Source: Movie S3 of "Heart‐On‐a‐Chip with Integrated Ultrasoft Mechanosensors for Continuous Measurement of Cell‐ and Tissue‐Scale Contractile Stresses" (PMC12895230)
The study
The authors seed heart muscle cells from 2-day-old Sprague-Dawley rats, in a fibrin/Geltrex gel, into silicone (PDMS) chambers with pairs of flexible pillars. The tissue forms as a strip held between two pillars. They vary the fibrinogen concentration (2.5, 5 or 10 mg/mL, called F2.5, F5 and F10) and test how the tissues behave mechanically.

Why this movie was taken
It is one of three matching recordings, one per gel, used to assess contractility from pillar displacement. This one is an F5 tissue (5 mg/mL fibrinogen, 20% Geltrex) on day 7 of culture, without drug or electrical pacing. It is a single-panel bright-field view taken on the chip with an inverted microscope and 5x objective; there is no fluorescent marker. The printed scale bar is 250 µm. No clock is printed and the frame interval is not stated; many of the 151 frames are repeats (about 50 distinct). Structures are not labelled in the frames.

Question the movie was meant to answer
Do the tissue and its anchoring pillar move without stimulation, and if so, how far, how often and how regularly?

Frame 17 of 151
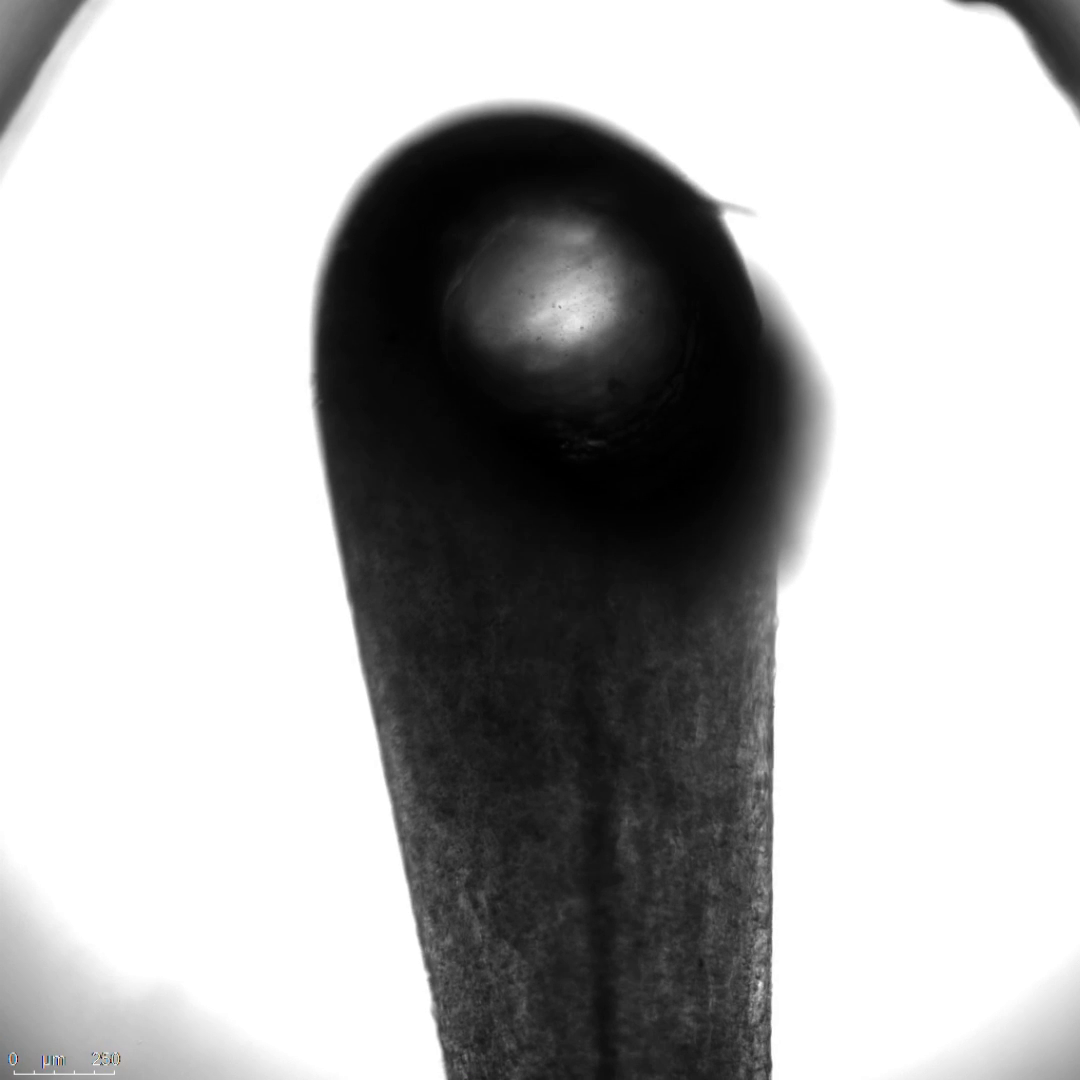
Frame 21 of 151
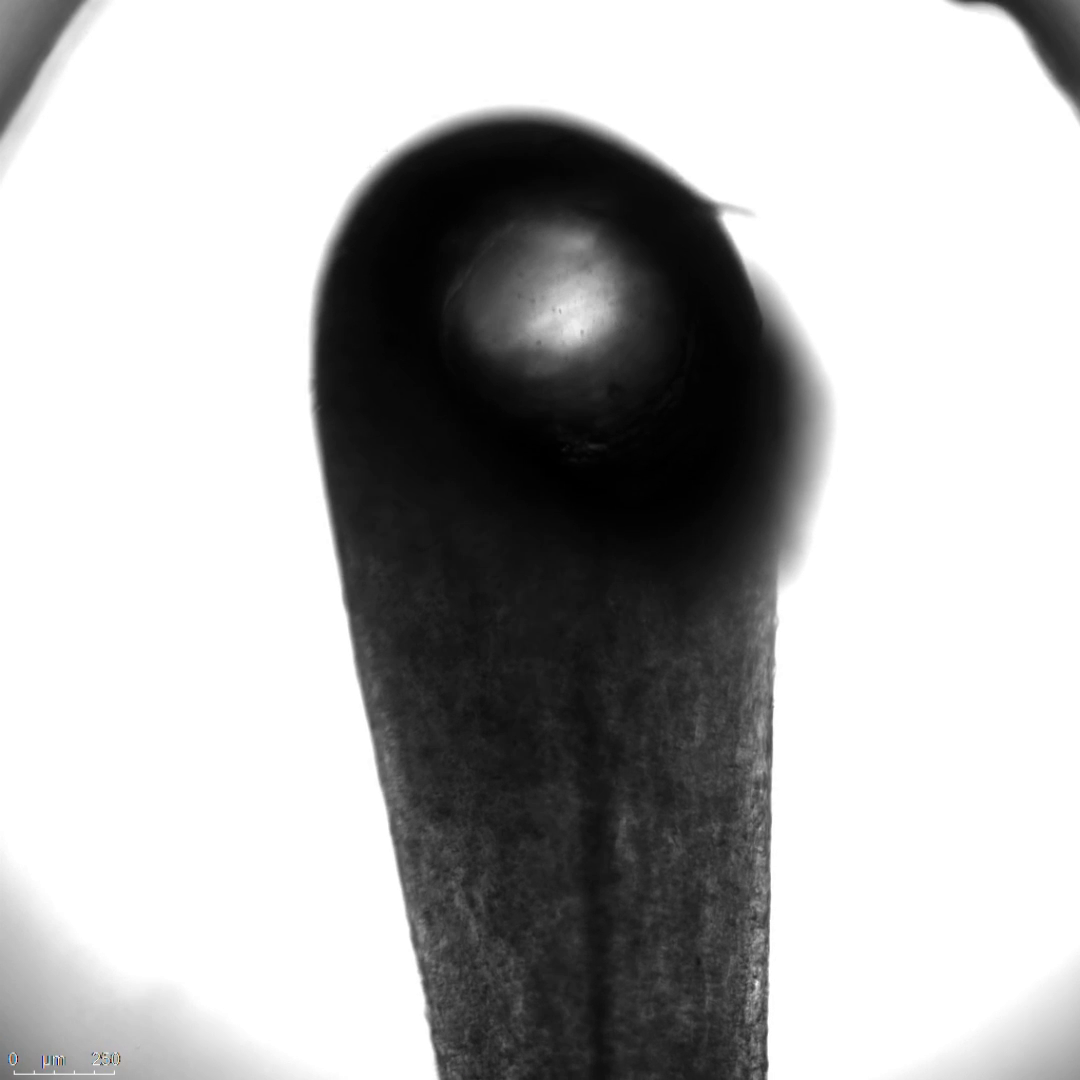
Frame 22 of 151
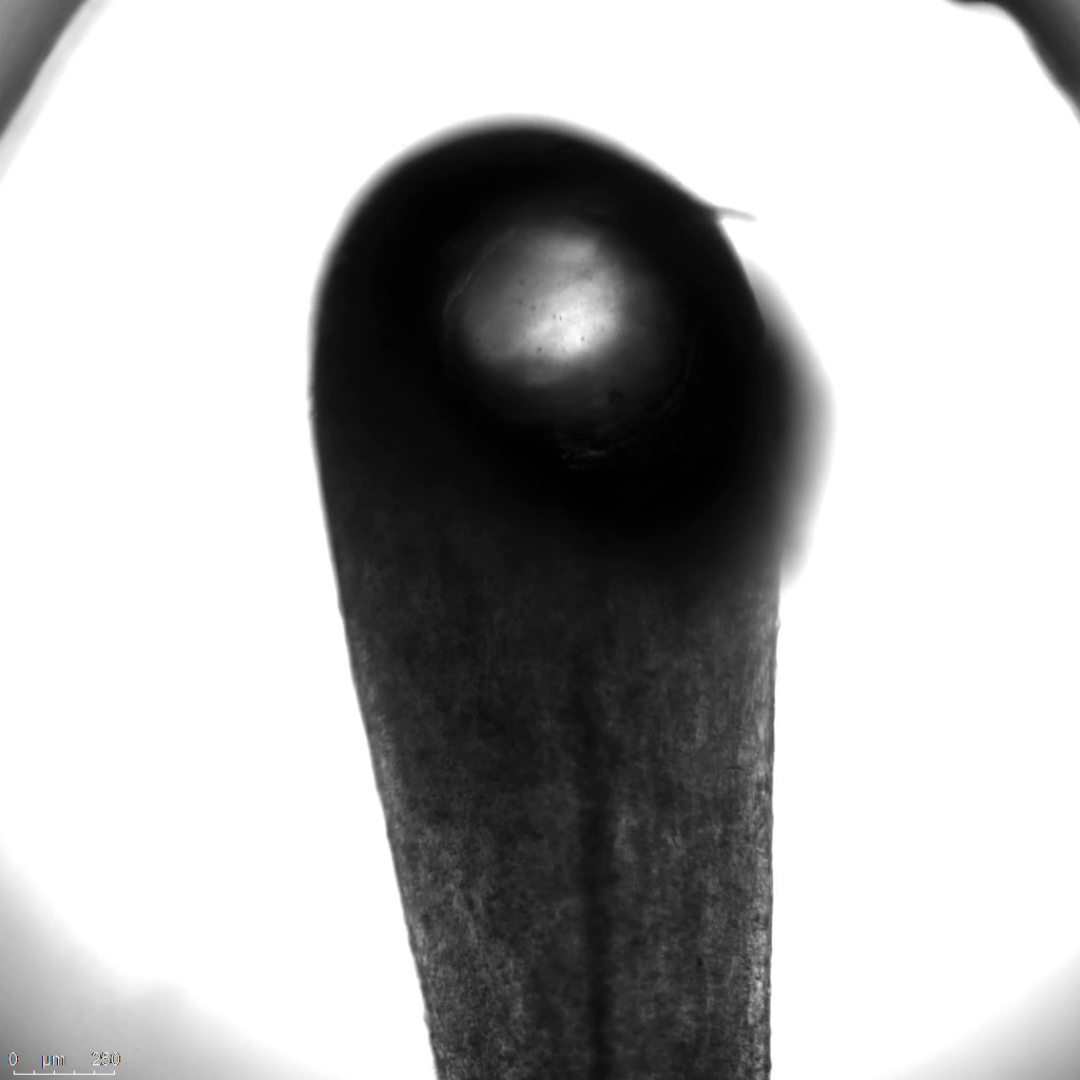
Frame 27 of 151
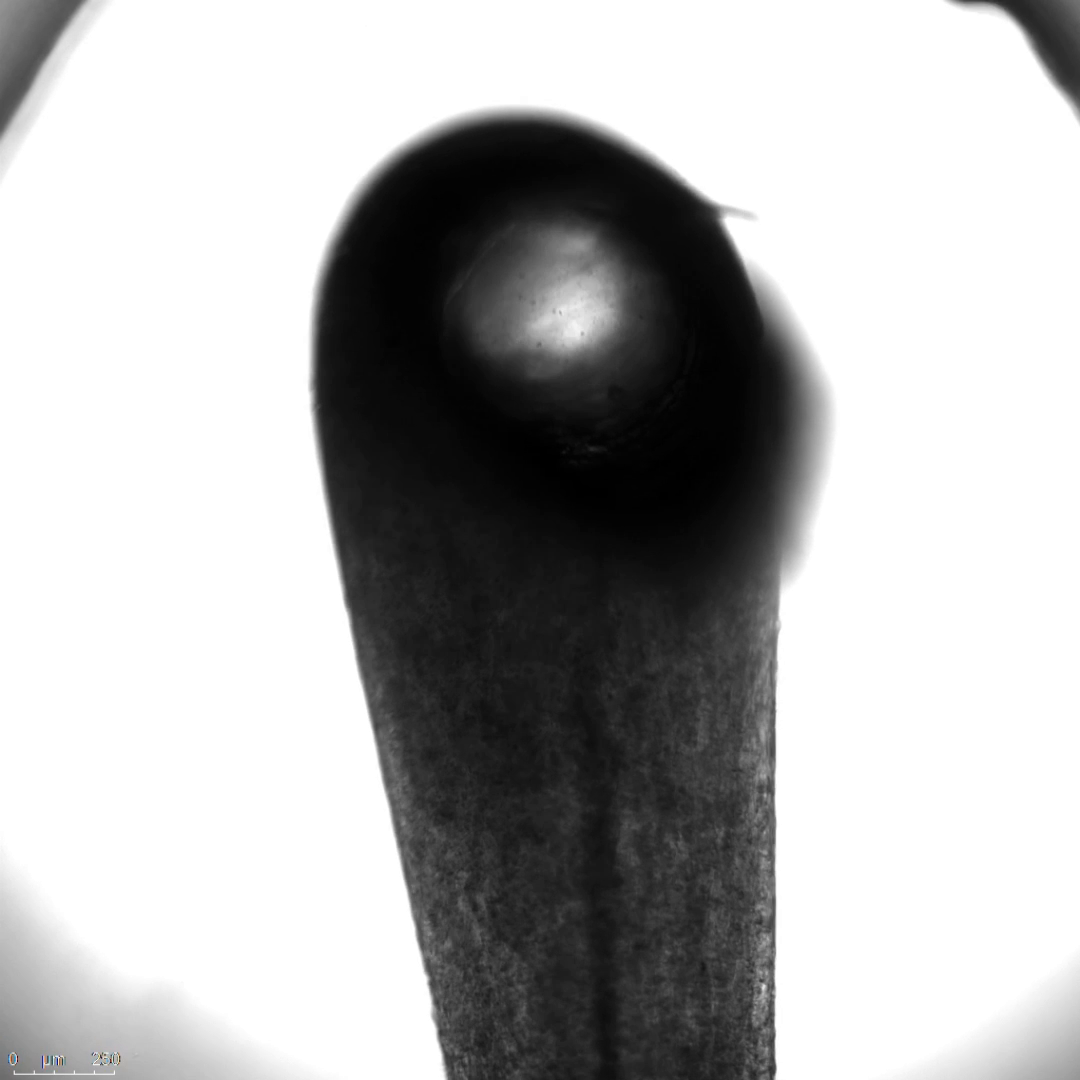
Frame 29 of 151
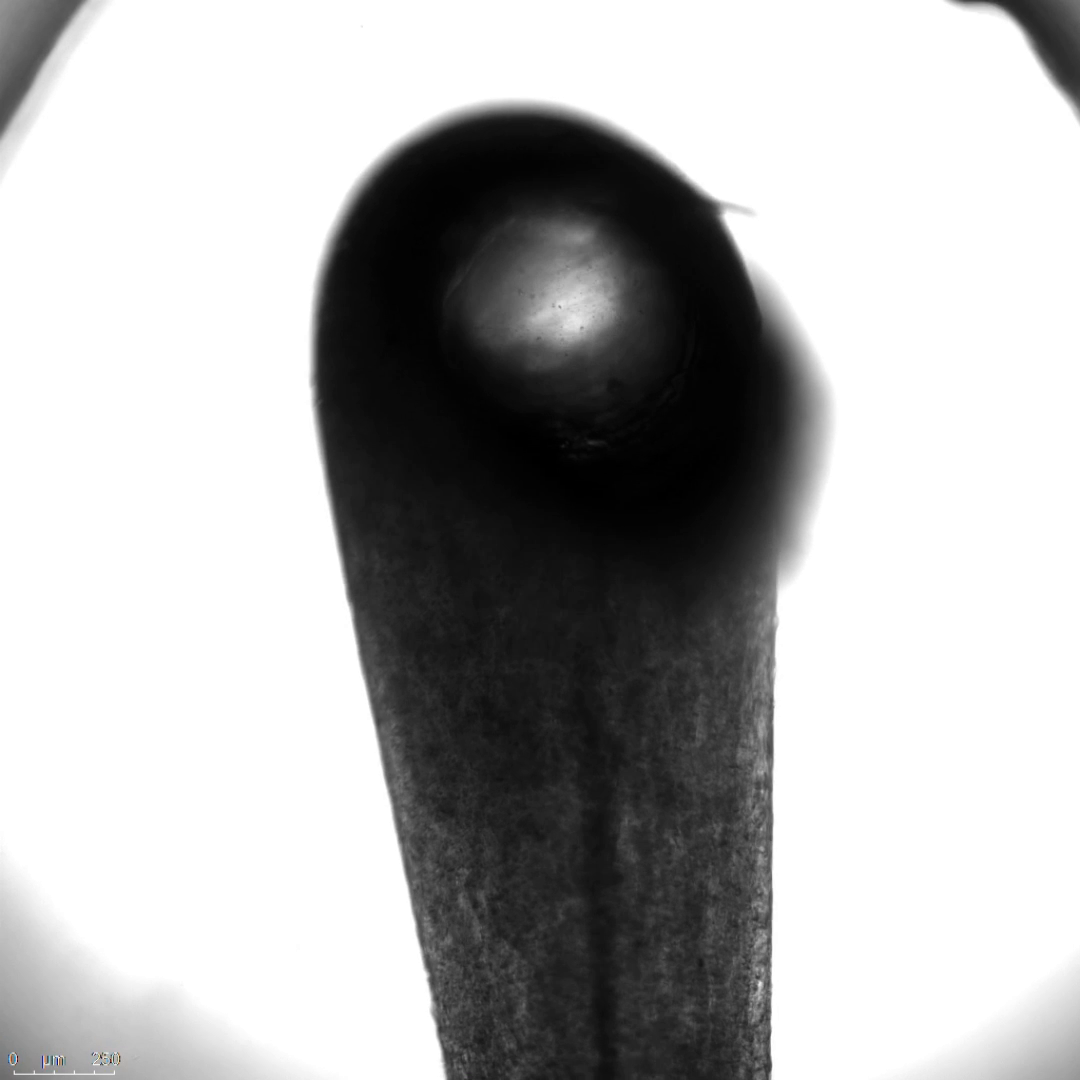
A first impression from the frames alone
The strip appears to widen more than its mean lengthwise shortening should produce, hinting at flattening, torsion or very local shortening. Seen: width grows about 30 µm per beat (3–4%), while the pillar travels about 42 µm. I estimate from the sheets and scale bar that about 1.7–1.8 mm of tissue lies between pillar centre and the edge of view. Mean shortening is therefore at most about 2.4%, and less because the lower strip slides the same way as the pillar. Taper sliding adds only a few µm. Known: an isotropic incompressible strip should widen by about half its shortening. Inference: thickness may hardly change (anisotropic or layered tissue), shortening may be concentrated near the pillar, or a non-circular ribbon may rotate about its long axis. Torsion could also produce the sideways swing. The notes treated the widening as ordinary volume conservation and did not check its size.

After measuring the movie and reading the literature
Beating heart strip widens three times its shortening
In one filmed heart-muscle strip, the visible part shortened by about 1% and widened by about 3% on all 12 beats measured, which suggests, without a side view to prove it, that the strip gets thinner in the direction the camera cannot see.

A muscle strip that keeps its volume and swells evenly should widen by half of what it shortens. The first reader suspected that this one widens more. In this one F5 tissue it does, on 12 of 12 beats. What it does in thickness was not measured, and cannot be from a single-plane view.

The pillar travels about 52 µm per beat and the strip's width grows 3.4-4.1% at 9 of 9 rows. A strain map, the reader's own test, gives 1.09% shortening and 3.28% widening on average. The same tracker recovered an imposed -5/+2% deformation and found nothing between relaxed frames. Shortening is uneven across the width, from about 0 to 2%. Tissue patches transmit about 4% more light at peak, consistent with less tissue per unit area, although this signal lags the motion.

Most pillar travel is lost close to the pillar: the hole moves about 21 px, surface texture at y=600 about 8. The reader was right that shortening concentrates there, but it cannot explain widening further down. Torsion is not supported beyond a small amount, since midline texture stays within about 2 px of the midpoint of the edges. Bending by the tilting pillar may hide some shortening at depth. The free left edge also shortens only about 1%, so I give bending 20% as the whole cause.

If volume is constant, thinning of about 2% along the viewing axis follows. That is inference.

Next to the pillar the excess is clear in 3 of 4 other movies (F2.5, untreated, norepinephrine, the last on one pair) and weak in F10, which moves with its background. Further away it disappears in F2.5 and norepinephrine, where widening only equals shortening or reaches zero, and persists at about 0.9% in the untreated tissue. A sustained excess is therefore seen in 2 of 5 movies. I favour an end effect of anchorage for the gradient, but its cause is untested.

The paper uses these movies for pillar force. It reports static sensor flattening in z, and its Fig 7F shows sensor area rising about 2-3% per beat without discussing direction. Several figures and the supplementary images were not opened. The nearest known result is unequal cross-section deformation in contracting skeletal muscle by MRI. In 7 searches I found no report for pillar-held heart strips, though existing software already computes the needed strain. This is a repeatable two-dimensional measurement, a new case of a known kind, awaiting a side view.

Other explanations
1. Shortening concentrated near the pillar (reader's second option). True for pillar travel: about 13 of 21 px is lost between the hole and y=600. It does not explain the widening: local shortening where width was measured is 0-1.7%, not the 6-8% needed. As sole cause: 5%.
2. Torsion. Midline texture follows the midpoint of the two edges within 0.1-2.1 px; the largest mismatches (1.7-2.1 px, about 5 µm) are at y=650-700, so a small rotation is not excluded. It should not give the mean +3.3% dilation spread over the surface. About 5%.
3. Surface not representing depth: pillar tilt bends the strip and stretches the surface in focus, hiding mid-depth shortening, perhaps up to 1% (rough estimate). Against: the free-edge silhouettes also shorten about 1%, though the depth of those edges is not known, and 2% shortening would give only 1% widening. Contributes in part; as whole cause 20%. Test needed: side view or optical sectioning.
4. Out-of-plane straightening. By my estimate it needs about 20 degrees of initial tilt; texture contrast is similar in most bands (lower near the dark head) and steady through the beat. About 5%.
5. Focus, magnification, blur, taper or drift: countered by the threshold test, static corner, synthetic control and relaxed pairs. Below 3%.
6. Volume change: not tested; unlikely on the beat time scale.

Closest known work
Nearest: PMC7744822 (passages read): human calf muscle shortens along fibres, expands in one cross-fibre direction by nearly the same amount, and changes little or is compressed in the other. Same: unequal cross-section deformation. Differs: skeletal muscle in vivo, 3D MRI, third axis measured, ratio about 1 rather than 3. What is left as new: a measured widening-to-shortening ratio of 3 in one pillar-held heart strip, with its gradient from the pillar.
PMC12895230 (source, opened): static sensor flattening in z, and sensor area change per beat; no tissue strain found.
PMC4195266 (passages read): ultrasound transverse strain in muscle fascicles, smaller than expected; opposite sign.
PMC10965069 (passages read): MicroBundleCompute computes row and column strains in beating microbundles and mentions regions contracting or bulging; no such ratio in the passages read.
PMC13492994 (passages searched): brightfield metrics in microbundles; nothing on widening ratio found.
PMC5343287 (passages read): OCT of beating cardiac sheets detects beating; no thickness strain found.

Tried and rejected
Torsion, magnification change and global tilt were considered against the data and not supported.
Results against or not usable: S2 and S9 lose the excess away from the pillar; S4 shows hardly any shortening and has background motion; one S2 pair was badly chosen and reversed; S9 was tested on one pair and one of its bands, at pillar level, lost area (-0.5%); light change lags motion; tracking failed at y 480-580 in the dark zone; right-edge roughness tracking was noisy below y=840 (correlation about 0.5); edge threshold 80 was invalid. The first phase-correlation script crashed and was replaced by template matching.

